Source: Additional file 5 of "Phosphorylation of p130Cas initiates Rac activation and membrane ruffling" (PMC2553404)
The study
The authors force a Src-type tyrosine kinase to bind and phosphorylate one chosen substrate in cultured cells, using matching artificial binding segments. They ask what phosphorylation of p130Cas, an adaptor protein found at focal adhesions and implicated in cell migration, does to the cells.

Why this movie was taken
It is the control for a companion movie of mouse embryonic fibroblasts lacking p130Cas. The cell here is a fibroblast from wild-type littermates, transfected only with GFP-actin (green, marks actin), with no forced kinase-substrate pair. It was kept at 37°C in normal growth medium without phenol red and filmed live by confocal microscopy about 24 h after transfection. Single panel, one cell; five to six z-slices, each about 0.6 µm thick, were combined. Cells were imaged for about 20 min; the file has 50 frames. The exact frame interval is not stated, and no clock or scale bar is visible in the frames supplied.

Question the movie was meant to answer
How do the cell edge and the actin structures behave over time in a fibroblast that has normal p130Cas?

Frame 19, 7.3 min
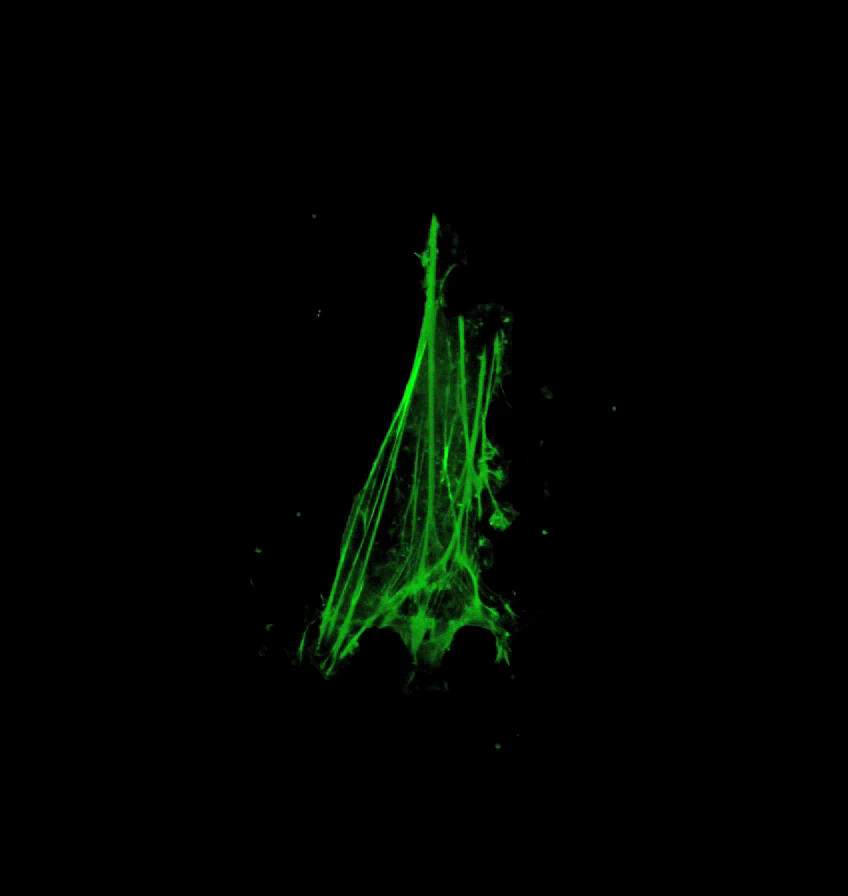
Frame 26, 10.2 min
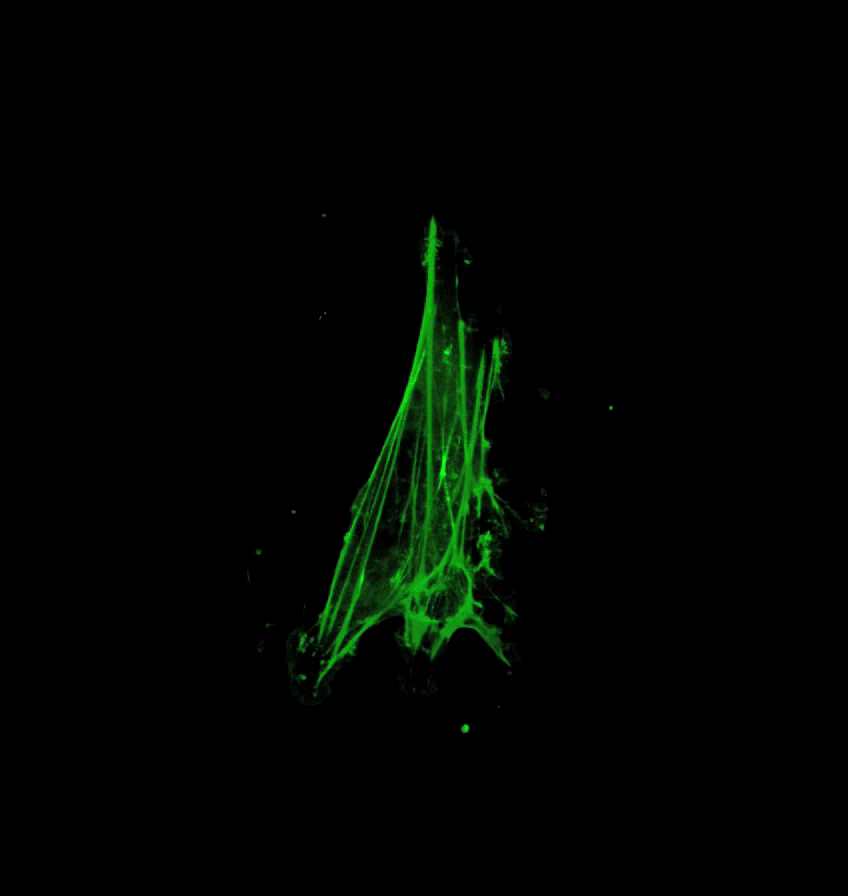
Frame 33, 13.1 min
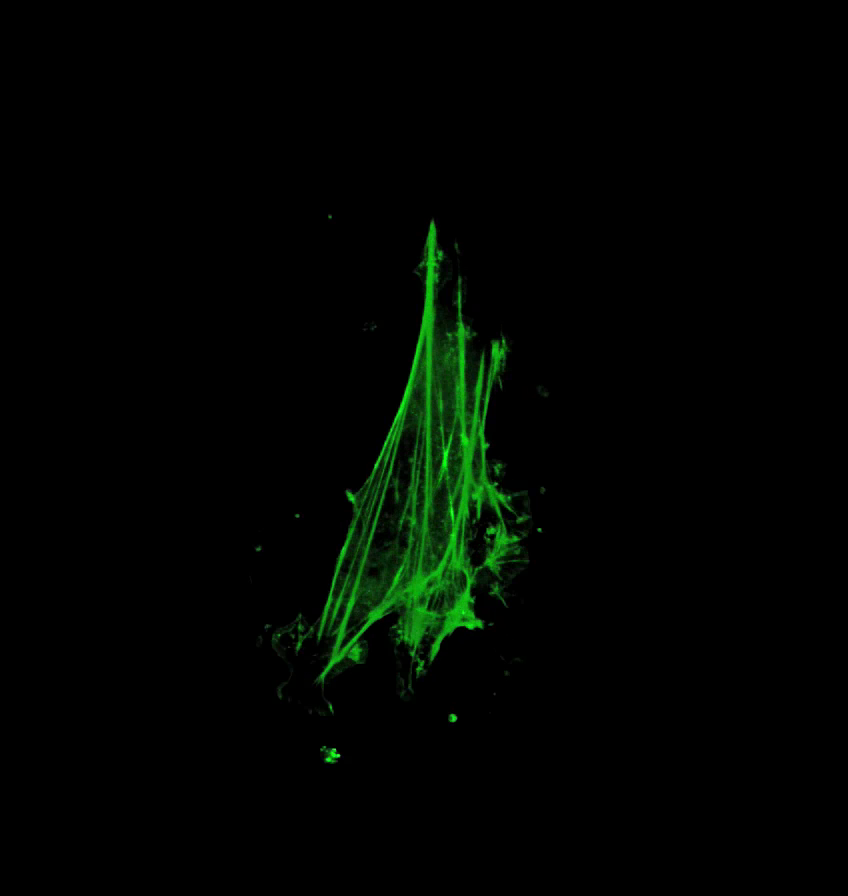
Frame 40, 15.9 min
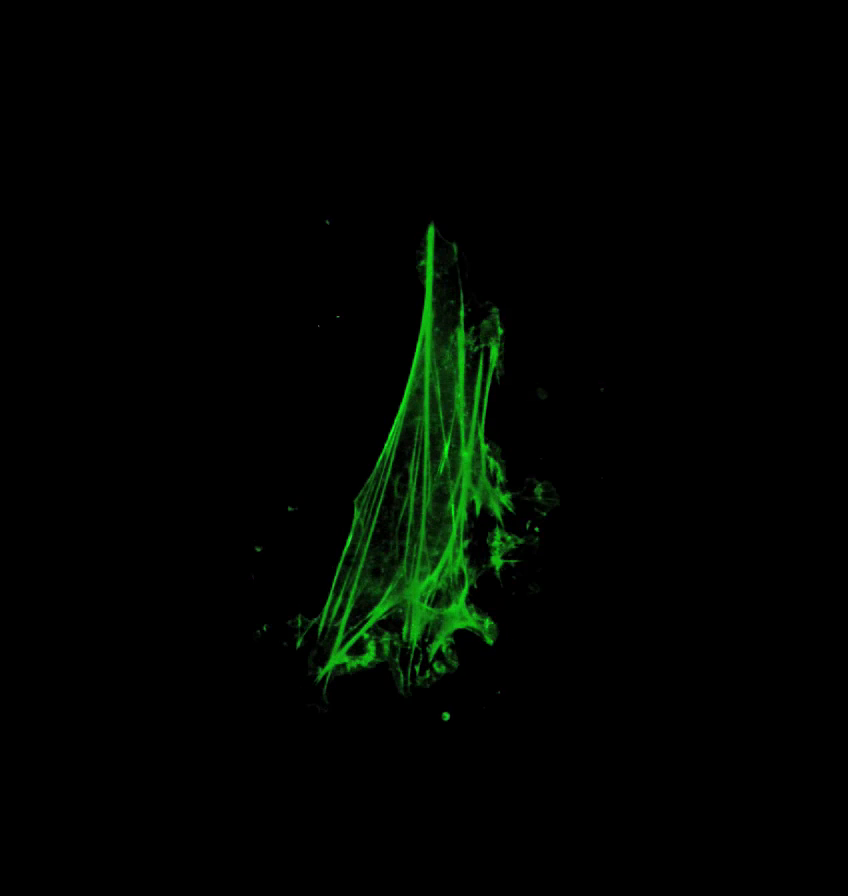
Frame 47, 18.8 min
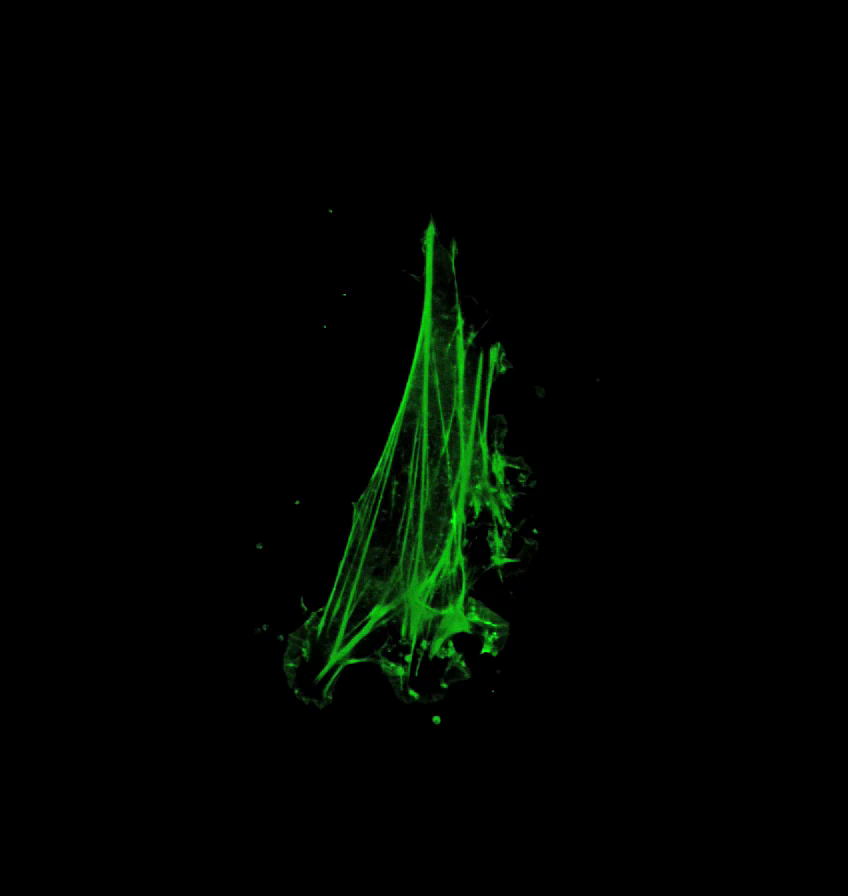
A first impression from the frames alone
A new load-bearing strand forms from a curved rib inside a transient sheet, and the tail becomes two-pronged. Seen: a rounded sheet fans out beside the tapered process at about 6.1 min. A curved bundle stands out in it at 7.3 min, and by about 10.2 min it is a straight strand in line with the end of the neighbouring fiber. The strand reaches full length by about 11.4 min, keeps its tip while another sheet passes over it (13.5-15.1 min), then borders an inward-curving edge and thickens to 20 min. Inference: a short-lived lamellipodium left an adhesion that nucleated or extended a stress fiber, so protrusion that looks wasted adds to the contractile framework and widens the tail. Alternative: the strand was a faint, pre-existing filopodium or retraction fiber that later gained actin.

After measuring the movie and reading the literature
New actin strand grows beside a fibroblast's tail
In one event in one mouse fibroblast, a short curved actin rib from a brief sheet-like protrusion beside the tail lined up with a nearby fibre as its bright head slid toward the cell, and a second protrusion supplied a separate outer tip, so the tail ended with two prongs.

This is one event in one cell; none of four other movies repeats the whole sequence. No adhesion or myosin marker, laser cut or larger sample exists here, so the cause, the tension and the need for a sheet are untested.

The wild-type fibroblast begins with a single tapering tail flanked by a shorter stress fibre. In frames 1-7 the gap beyond the shorter fibre's end is dark above the display floor, and the tail is withdrawing. A rounded sheet fans out from the tail. As it fades, a curved rib stands out (frames 17-21), rooted on the tail shaft. Its foot leaves the shaft and it aligns with the neighbouring fibre's end as a web fills the gap; by frame 25 it is straight to about 1.5 pixels. The tail ends with two prongs.

Three parts of the first reader's account need correcting. First, the rib's bright head is not the final anchor: from frame 21 to 33 it slides inward at 2.66 pixels per frame (r = 0.99) and merges with the neighbour fibre, while debris does not move with it. Second, the lasting tip comes from a second lobe and is clear at frame 29, but the stretch between tip and rib head is nearly dark in most of frames 29-33; the strand stays above threshold along its length only from frame 41. Third, the strand brightens relative to its neighbour, from 0.1-0.2 to 0.53, but not steadily: the ratio falls to about 0.35 around frames 38-44, and summed signal is no higher at frame 50 than at frame 33. From frame 39 the bright segment at the outer tip lengthens inward. Tail withdrawal slowed before the strand was complete.

A near-stationary tip with inward growth is what an adhesion feeding a fibre could look like. In the paper's fixed cells, fibre tips carry phosphotyrosine or p130Cas patches. That is indirect. An edge cable along the web is the main rival: the p130Cas-null cell brightens an edge strand without a visible sheet, although its link existed at the start. The other movies show prongs or strands left by retraction or a stable fork.

The paper mentions only ruffling, lamellipodia and actin reorganization. The nearest opened paper ties lamellipodial cycles to maturing filopodia adhesions and new stress fibres in fibroblasts; filopodial bundles reused in stress fibres are reported through checks. What remains new is the place and the two-step order, in a single event: a new example of a known kind.

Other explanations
(a) Edge cable of an advancing web strung between tip and fibre end, about 20%: for, it coincides with the web edge from frame 22 and file 4 shows an edge strand without a sheet; against, the strand stands out beyond the web in frames 29-33 and carries a discrete sliding node. (b) Pre-existing faint filopodium or retraction fibre that later gained actin, about 10%: for, the display floor is clipped and no membrane marker exists; against, the corridor is at or near zero before the sheet and the rib is first seen curved and rooted elsewhere. (c) Retraction fibre left by the second lobe, about 8% for the whole strand and likely for its outer half in frames 27-30: for, it clears as the lobe fades, as in file 2; against as sole cause, it later fills inward. (d) Drift, focus or projection artefact, about 2%: debris does not move with the node and the feature lasts over 25 frames.

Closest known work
PMC4167701 (opened by keyword) is the nearest opened paper: rat embryonic fibroblasts; filopodia shaft adhesions mature only where the adjacent lamellipodium cycles, then associate with new circumferential stress fibres. Same: protrusion cycles tied to new bundles at a fibroblast edge. Differs: spreading edge and integrin marker, not a tail. PMC2910478 (opened): lateral filopodia associate with myosin II and become arcs; melanoma leading edge. Nemethova, Auinger and Small 2008 (PMC2290848; not in the open collection; known here only through): filopodial bundles reused in lamellar stress fibres in fish fibroblasts and B16 cells; probably the closest mechanism. PMC3718327 (opened): dorsal fibres elongate from focal adhesions and ventral fibres form by fusion. PMC3312244 (opened): review with the same points. PMC8610420 (abstract only): stress fibres extended at the front by new adhesions in fly epithelium. Left as new: only the place (a withdrawing tail) and the two-step order, in one event.

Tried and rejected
Whole-image correlation follows cell shape change, so debris was used for drift. The centroid tracker in a check wandered; local maxima replaced it. The fibre-end threshold fails after frame 26, when the strand joins. Ridge tracing fails before frame 22 and in frames 34-37 (ruffle overhead). Width was not measured, so 'thickens' was narrowed to 'brightens'; the first draft's 'full length by frame 29' was narrowed to 'tip spot present, gap filled from about frame 41'. No speed in um/min, as pixel size is unknown. The file 4 gap measurement caught neighbouring fibres, so that comparison rests mainly on images. No systematic search for other such events within the cell was made.

